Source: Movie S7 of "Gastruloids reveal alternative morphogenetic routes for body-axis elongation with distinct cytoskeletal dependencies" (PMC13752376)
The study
The authors grow gastruloids, aggregates of mouse embryonic stem cells used as a model of posterior body-axis formation, either free-floating or on glass coated with matrix proteins such as laminin. They compare their shape and cell movements and test cytoskeletal inhibitors.

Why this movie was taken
It belongs to the tests of formins, proteins that nucleate actin filaments. According to the caption, the gastruloid is on laminin in 25 µM SMIFH2, an inhibitor of formin FH2 domains that also inhibits several myosins. The treatment is not labelled in the frames, and the time of drug addition is not given for this movie. The GPI-GFP line carries GFP at the cell membrane (white). Left: whole gastruloid; right: enlargement of the yellow box. Filming is from day 4 to 5 of culture; the printed clock runs from 0 to 850 min, about 5 min per frame. Scale bar 500 µm (left panel).

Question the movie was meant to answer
How do the outline of the gastruloid and the cells at its edge behave over time on laminin in the presence of SMIFH2?

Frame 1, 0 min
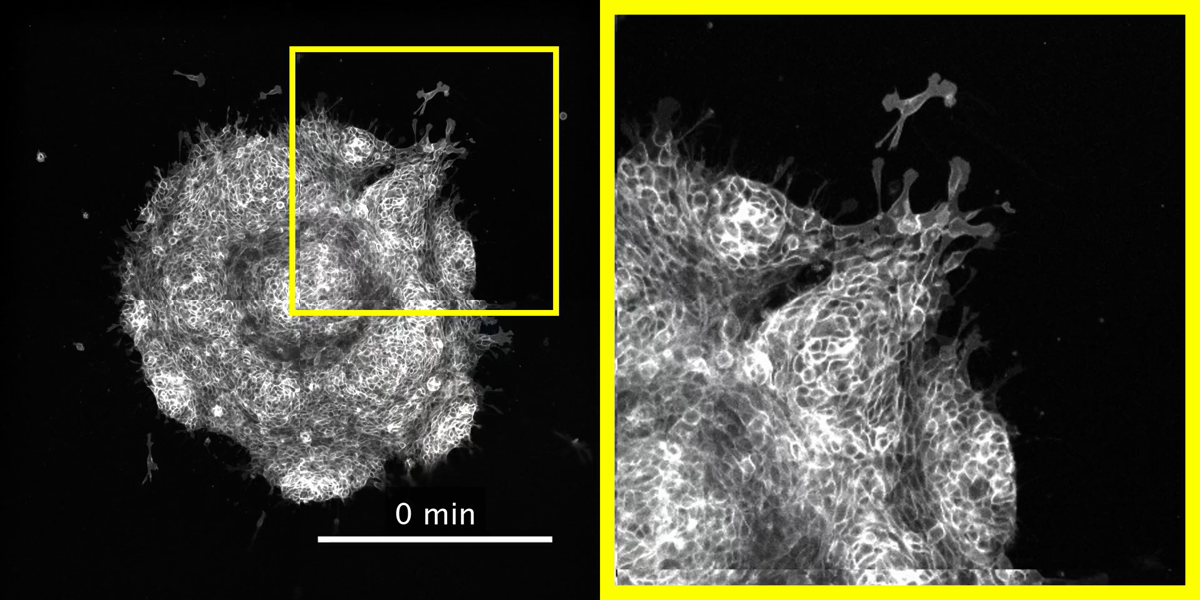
A gastruloid is a ball of mouse embryonic stem cells that, free-floating, normally breaks symmetry and elongates like the posterior body axis. On laminin, its cells can also bind the substrate, probably through integrins, so cohesion between neighbours competes with traction on the glass. Edge cells push out lamellipodia mainly through Arp2/3-branched actin, while formins build unbranched filaments for filopodia and contractile bundles on which myosin pulls. SMIFH2 targets formin FH2 domains but also several myosins, some at similar doses (PMC8121067), so any change could reflect lost filament assembly, lost contractility or both. GPI-GFP outlines membranes and does not report actin itself.

At clock 0 the gastruloid has already attached and spread into a roughly round sheet about 800 µm across, with no single elongation axis. Compact, rosette-like clusters of small polygonal cells, probably epithelial, sit among stretched, aligned cells, suggesting tension or flow between them. Along the rim, cells extend thin processes and stalks with broad, fan-shaped tips; in the enlarged region they gather at a pointed corner joined to a neighbouring cluster by a taut, concave edge. A few isolated cells lie on the glass beyond it. Protrusion and spreading machinery has therefore worked up to now, but whether the drug has acted yet cannot be told.

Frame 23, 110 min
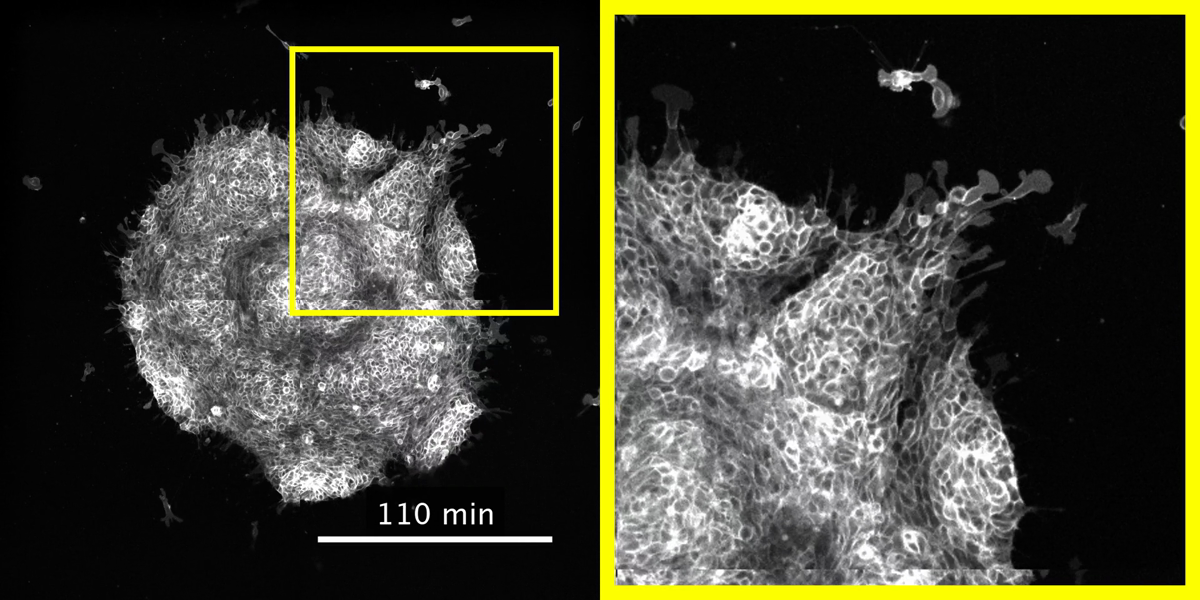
Edge cells keep cycling through protrusion and retraction, and several leave, yet the gastruloid as a whole neither spreads nor elongates. Its area stays nearly the same, while fan-tipped processes along the rim are replaced repeatedly.

Escape is clearest at the pointed corner, where three cells go within half an hour. A cell on a fan-tipped stalk is free by 10 min, a second cuts its tail by about 30 min, and a third leaves sideways at about the same time. The second takes on a crescent shape and glides away at roughly 1.5–2 µm/min, touching another isolated cell by about 90 min. The crescent probably reflects one broad, Arp2/3-driven lamellipodium, so branched-actin protrusion and laminin adhesion still work. A bright, rounded pair at the corner at 35–45 min may be a division.

Most rim cells stay attached, and the concave edge persists, so cohesion appears to hold and some tension probably remains. Cells also still retract, which argues against complete loss of contractility, but partial formin or myosin inhibition cannot be excluded.

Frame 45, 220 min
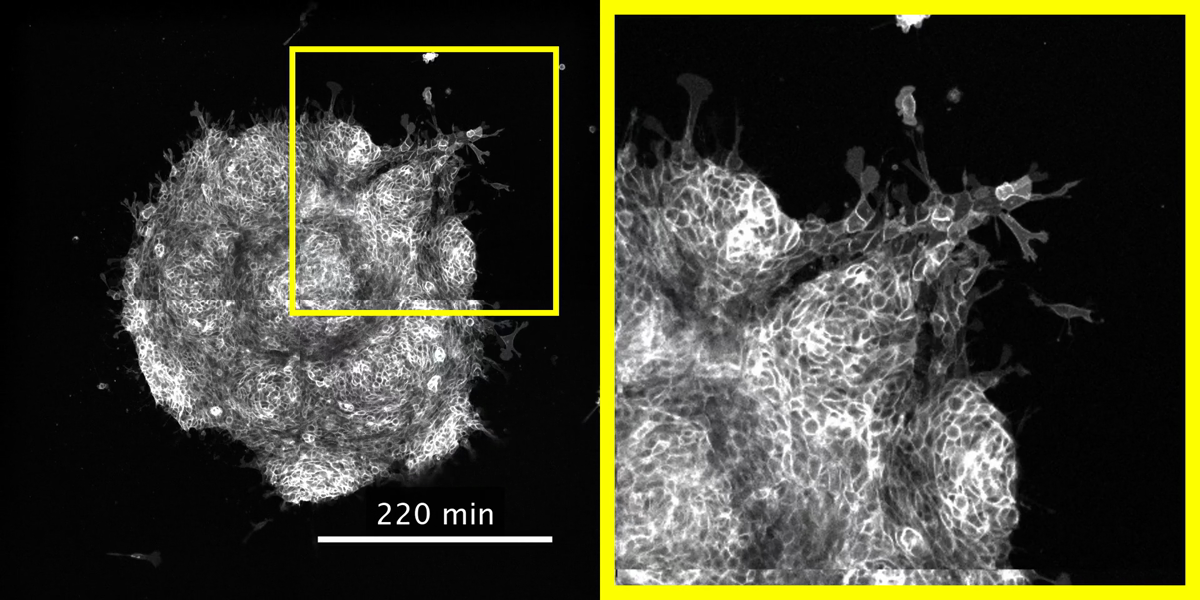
The rim is dividing into compact clusters joined by stretched cell bridges, although the gastruloid as a whole stays about the same size and does not elongate. At the corner, cells reach outward by 130 min and then largely hold position, repeatedly stretching, drawing in and re-extending forked processes. Behind them, the cells linking the corner to the neighbouring cluster line up into a narrow cord by 220 min, while the oval cluster on the other side rounds up and a deeper notch opens beside it.

This probably reflects traction by the tip cells against cohesion and contraction within the clusters. It argues that substantial contractility remains, although passive stretching by crawling cells could also align the cord. The fan-tipped stalks are not by themselves a sign of the drug: an untreated gastruloid on laminin in the same study bears similar ones along its edge. They probably belong to how these cells crawl on laminin.

The isolated pair that touched comes apart by 130 min, so that contact was transient.

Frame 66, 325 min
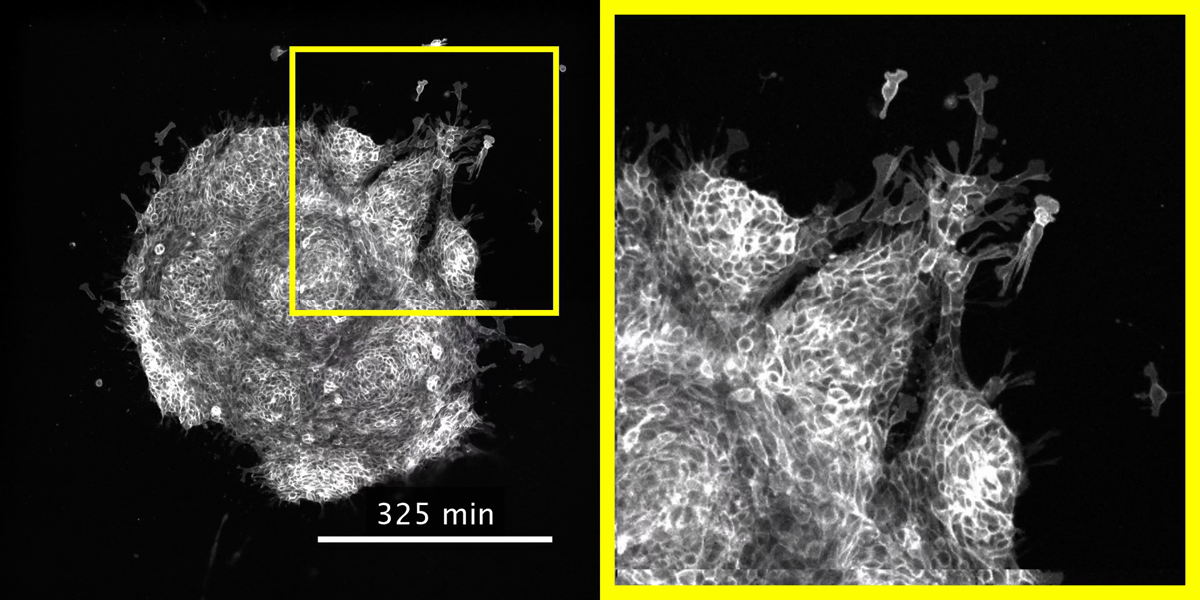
The tissue behind the corner is now parting along the stretched bridges, while the gastruloid keeps almost the same overall size and gains no body axis. By 240 min a cell-poor slit separates the central cluster from the cord, and by 325 min it is a long cleft. The cord has thinned to a few cells across but still ties the corner to the oval cluster. A second cleft opens toward the upper cluster, and the central cluster tapers toward the corner.

Probably cells slide into the compact clusters and cord while adhesion gives way between them. Tension along the cord would suit its straight, narrow shape, although its cells may simply be crawling.

Escape at the tip is reversible: one cell lets go at about 225 min, rounds up and is touching the tip cells again by 260 min. Beside it a process with a single broad fan at 280 min splits lengthwise by 290 min into three or four narrow prongs, about 60–70 µm long and still present at 325 min. They come from the fan-bearing process, so they are probably strips of it held at separate adhesions as the rest draws back. Rounded cells within the central cluster may be in mitosis.

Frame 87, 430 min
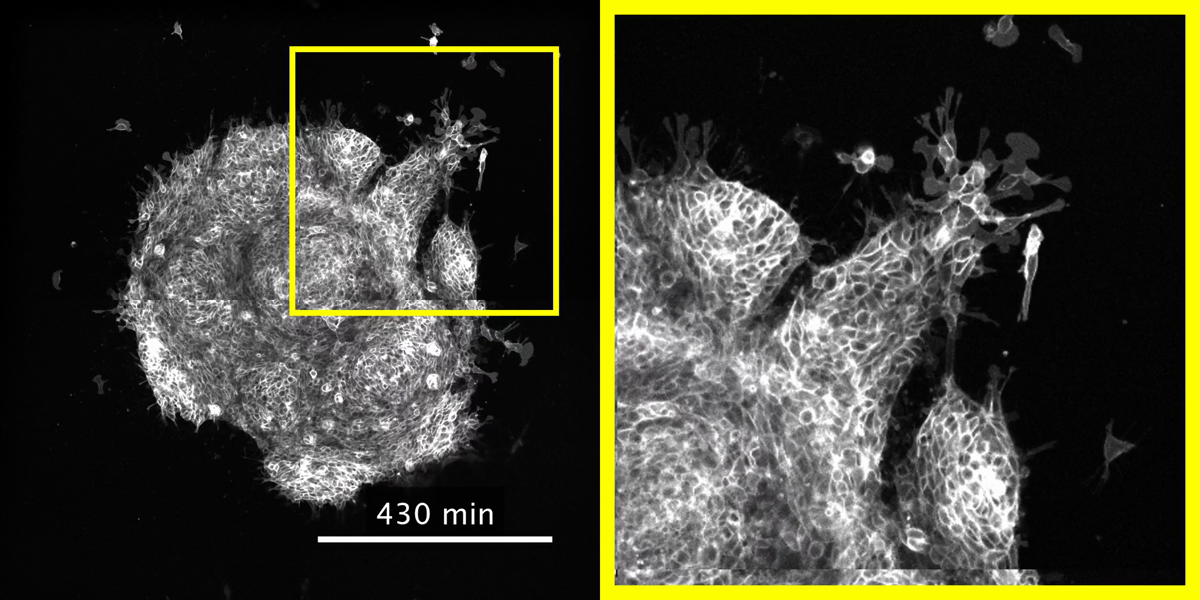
The clefts have opened to the outside, turning the corner into a separate tongue, although the gastruloid as a whole still neither spreads much nor elongates. The upper bridge gives way first: it thins to a few stretched cells by 360 min and is broken by 380 min, leaving a short stub that draws into the upper cluster. That cluster then shows a smooth, domed rim, consistent with cohesion and residual contractility. The central cluster now continues directly into the fan-tipped cells.

On the other side, the cord narrows to a faint strand by 430 min, and the oval cluster tapers toward it, as expected if the strand still carries tension. Its cells have probably moved into the tip or the cluster.

The pronged cell pulls in most of its extensions by 360 min, stands apart from the tip by 380 min and later re-extends as a narrow spindle, so retraction still works in this cell. An isolated cell rounds up brightly at 380 min, possibly for mitosis. A fan-tipped cell that lets go of the tip at about 385 min crawls up to it and then underneath it, and the two stay together at 430 min without clear daughters.

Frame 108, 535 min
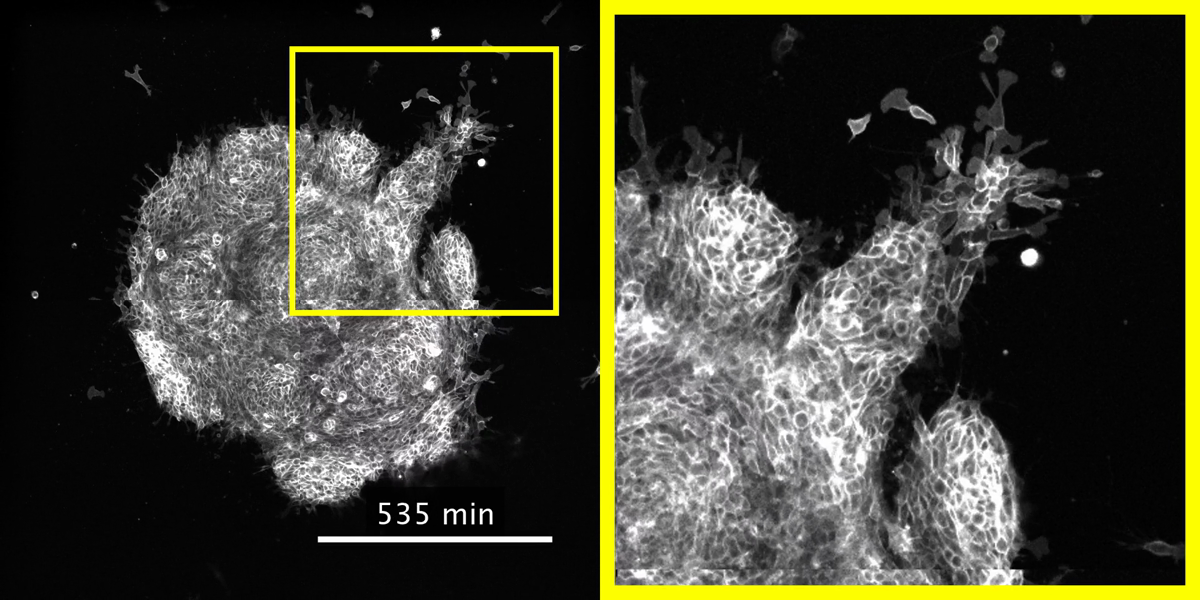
The sheet keeps breaking into compact clusters with motile cells between them, while the whole gastruloid stays about the same size and gains no axis. The strand to the oval cluster is gone by 450 min. That cluster loses its taper and becomes a smooth dome by 465–480 min, supporting my idea that the strand carried tension, although its edge cells could simply have retracted.

The tongue repeats this sorting: it narrows into a neck by 500 min, and by 535 min its body has rounded into a compact cluster, with loosely joined, fan-tipped cells linking it to a smaller group at the tip. Cohesion and residual contractility probably gather the cells behind while traction holds the leaders forward.

The isolated rounded cell elongates at about 440 min and by 455 min is two bright bodies joined by a thin neck, probably a division. With the cell that crawled under it they form a chain of three that touches the tip, then is free by 475–480 min; a different tip cell escapes at about 475 min. Beside the tip, probably the former spindle cell rounds up with blebs from 465 min and is a bright sphere at 535 min. Seventy minutes of blebbing without daughters is unlike a normal mitosis; stress, detachment or a stalled division are all possible.

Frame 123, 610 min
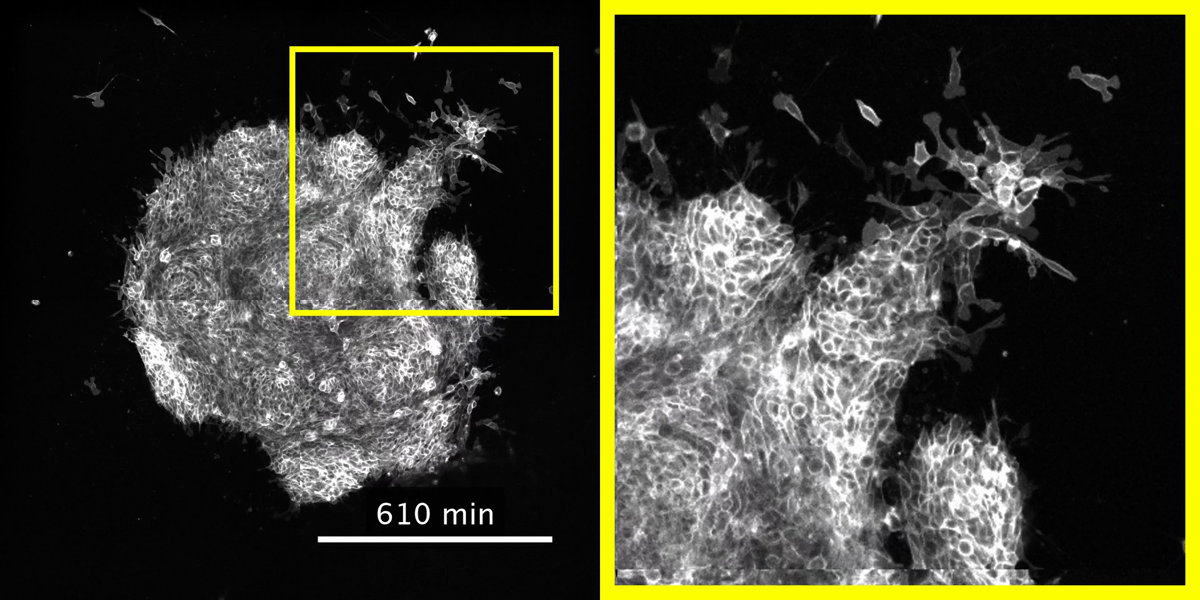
The tip cells are now gathering into a small compact cluster of their own, while the gastruloid stays about the same size and gains no axis. By 585–610 min, small rounded cells pack at its centre and fan-tipped processes radiate around them, so a few stretched cells now bridge the tip and the tongue. Cohesion and residual contractility probably draw the inner cells together while outer cells pull on laminin. Along the tongue's flank, other cells spread fans into the gap facing the oval cluster, whose edge draws back slightly.

The bright sphere recovers: it throws out large round blebs at 570 min, re-spreads from 575–585 min and stretches into a long, beaded spindle reaching the tongue by 610 min. That rules out death so far, and no distinct daughters appear. A second cell on the tongue's flank blebs at about 575 min and re-spreads within minutes. Blebs usually need a contracting cortex, so some myosin activity probably persists.

The rim beyond the oval cluster, outside the enlarged area, begins to fray: stretched cells pull away as strands from about 555 min, and rounded or crawling cells come loose. More single cells also roam beyond the tip, some entering from outside the enlarged area.

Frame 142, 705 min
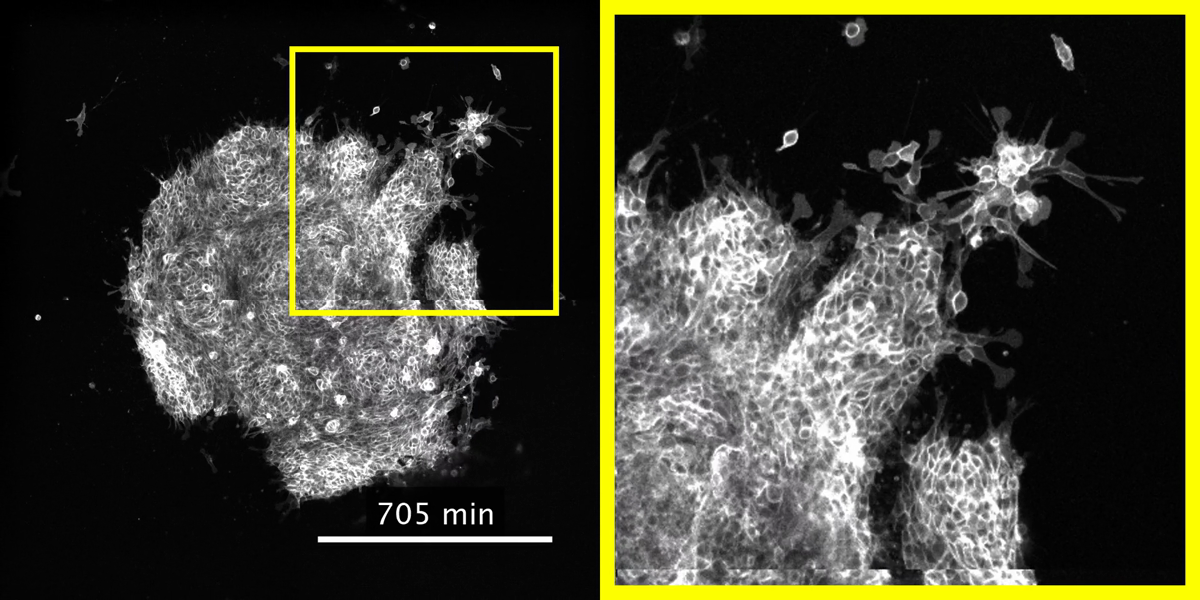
The tip is completing its partition from the tongue, while the whole gastruloid still neither enlarges nor gains an axis. Its small core brightens and tightens by 675–705 min as outer cells keep radiating long, fan-tipped stalks. The stretched cells bridging it to the tongue dwindle to a few thin processes, and a chain of about three cells beside the bridge, still connected at 690 min, appears free at 705 min.

The tongue becomes a smoother-sided lobe of tightly packed polygonal cells, with motile cells confined to its margin. This repeats the earlier sorting and fits cohesion with residual contractility inside and traction outside, though differences in cell adhesion alone could also sort them.

Elsewhere the outline erodes. The frayed rim beyond the oval cluster opens into strands, gaps and loose rounded cells by 705 min, and a notch deepens on the side opposite the tongue, so cell loss or retraction outweighs spreading there.

Beyond the tip, two single cells close together at 660–680 min have parted by 690 min, leaving a thread roughly 100 µm long. By 705 min the trailing cell is compact, so contacts remain brief and retraction still works. Slow thread release could reflect weakened myosin, but this remains a guess.

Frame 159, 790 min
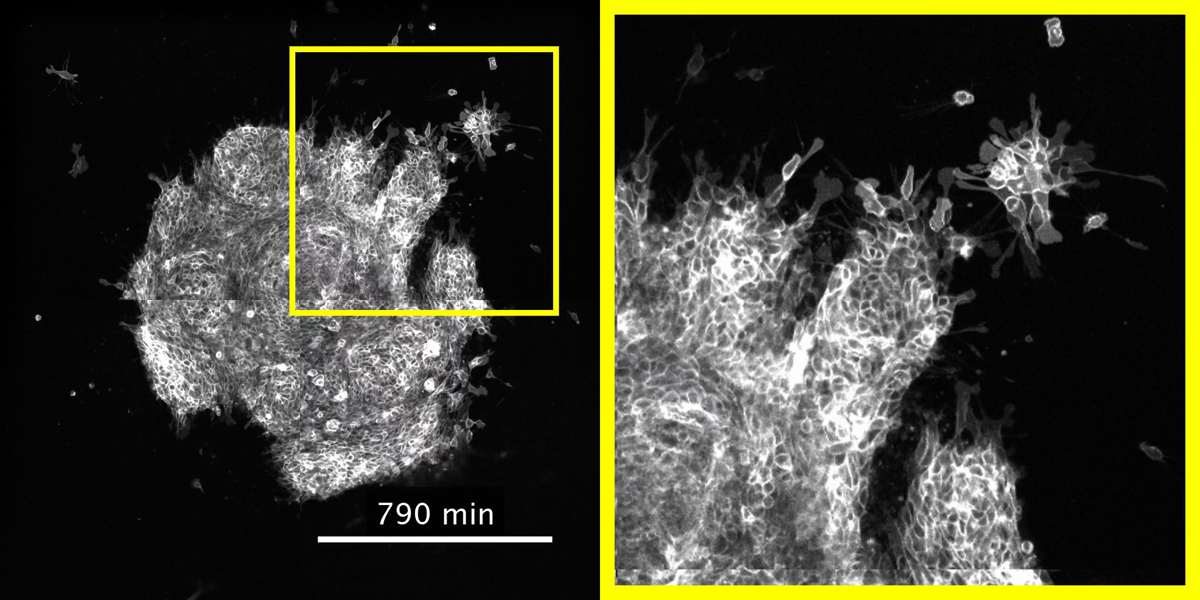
The tip cells now form a nearly independent island, while the main sheet becomes more lobed, recedes slightly and gains no axis. The island's bright core loosens into a flatter, rosette-like group by about 745 min and then partly tightens again, with fan-tipped stalks pointing in all directions. It drifts only about 15–20 µm outward over this interval; traction pulling almost equally on all sides, balanced by cohesion, could hold it in place. Single cells still leave it: one breaks away at about 755 min and crawls off as a spindle, and another separates on the outer side at about 775 min. Only thin processes and a few single cells lie between the island and the tongue.

The tongue draws in most of its flank processes by 735 min and rounds further. The edge facing the upper cluster brightens as the cleft deepens, perhaps because cells pile up there. Part of the chain freed at 705 min touches the tongue's end again by 760 min, so escape is reversible.

Beyond the island, a spindle cell rounds up by 720 min, stays spherical for about 40 min and becomes two equal bodies by 765–770 min. This is almost certainly a division, so cleavage can begin on an ordinary timescale despite SMIFH2, though final separation is not shown.

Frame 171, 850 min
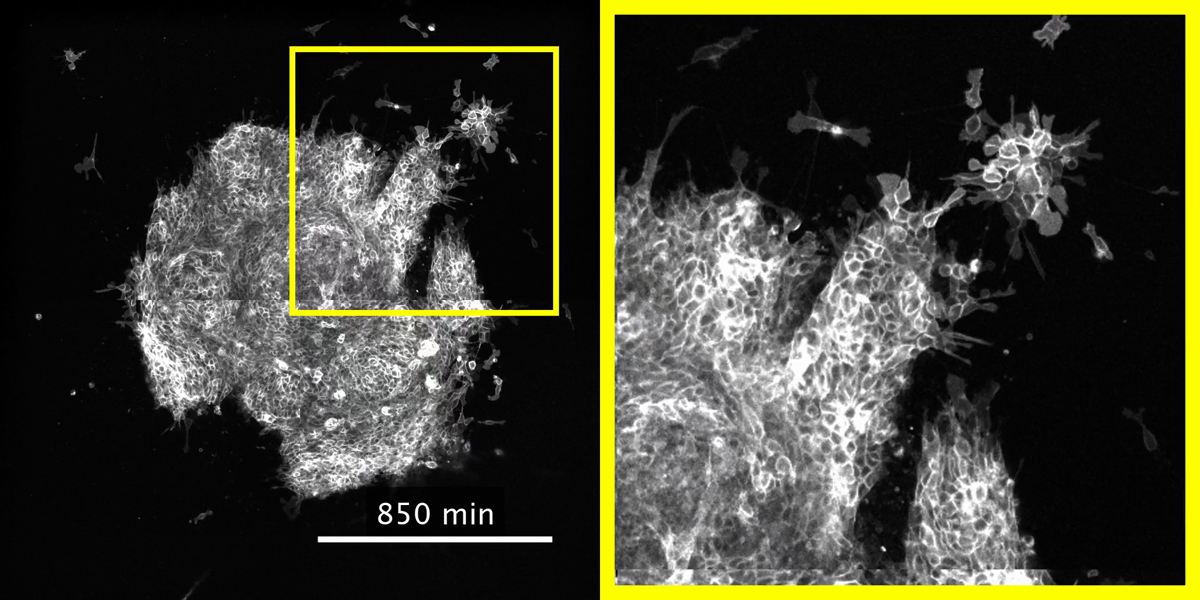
The island is reconnecting with the tongue as the recording ends, so partition here is reversible. A cell at the tongue's end stretches across the gap, and by 840–850 min a narrow chain, one to two cells wide, joins the two. Another cell leaves the gap around 815 min and settles against the island. The cell that left the island at 755 min, meanwhile a two-fanned spindle, contracts at 835 min and by 850 min touches it, so this escape too is being undone.

The tongue's flank re-extends slender stalks, and its bright cleft-facing edge shrinks, suggesting that piled cells spread out. A cell from the neighbouring margin detaches by 820 min, crawls with fans at both ends and is met by a rounded cell arriving from outside. The two probable daughters re-spread but stay in contact across a membrane line.

The oval cluster tapers again with no strand attached. Traction by its own edge cells can therefore create this shape, weakening my strand-tension inference.

Across 850 min the gastruloid becomes lobed and its rim frays, but it stays about 800 µm wide without an axis, losing roughly 5–8% of its area. An untreated gastruloid on laminin in the same study instead gained about 12% and lengthened broad, cohesive tongues over a similar time. The contrast fits a need for formins or myosins, but it rests on one example of each.

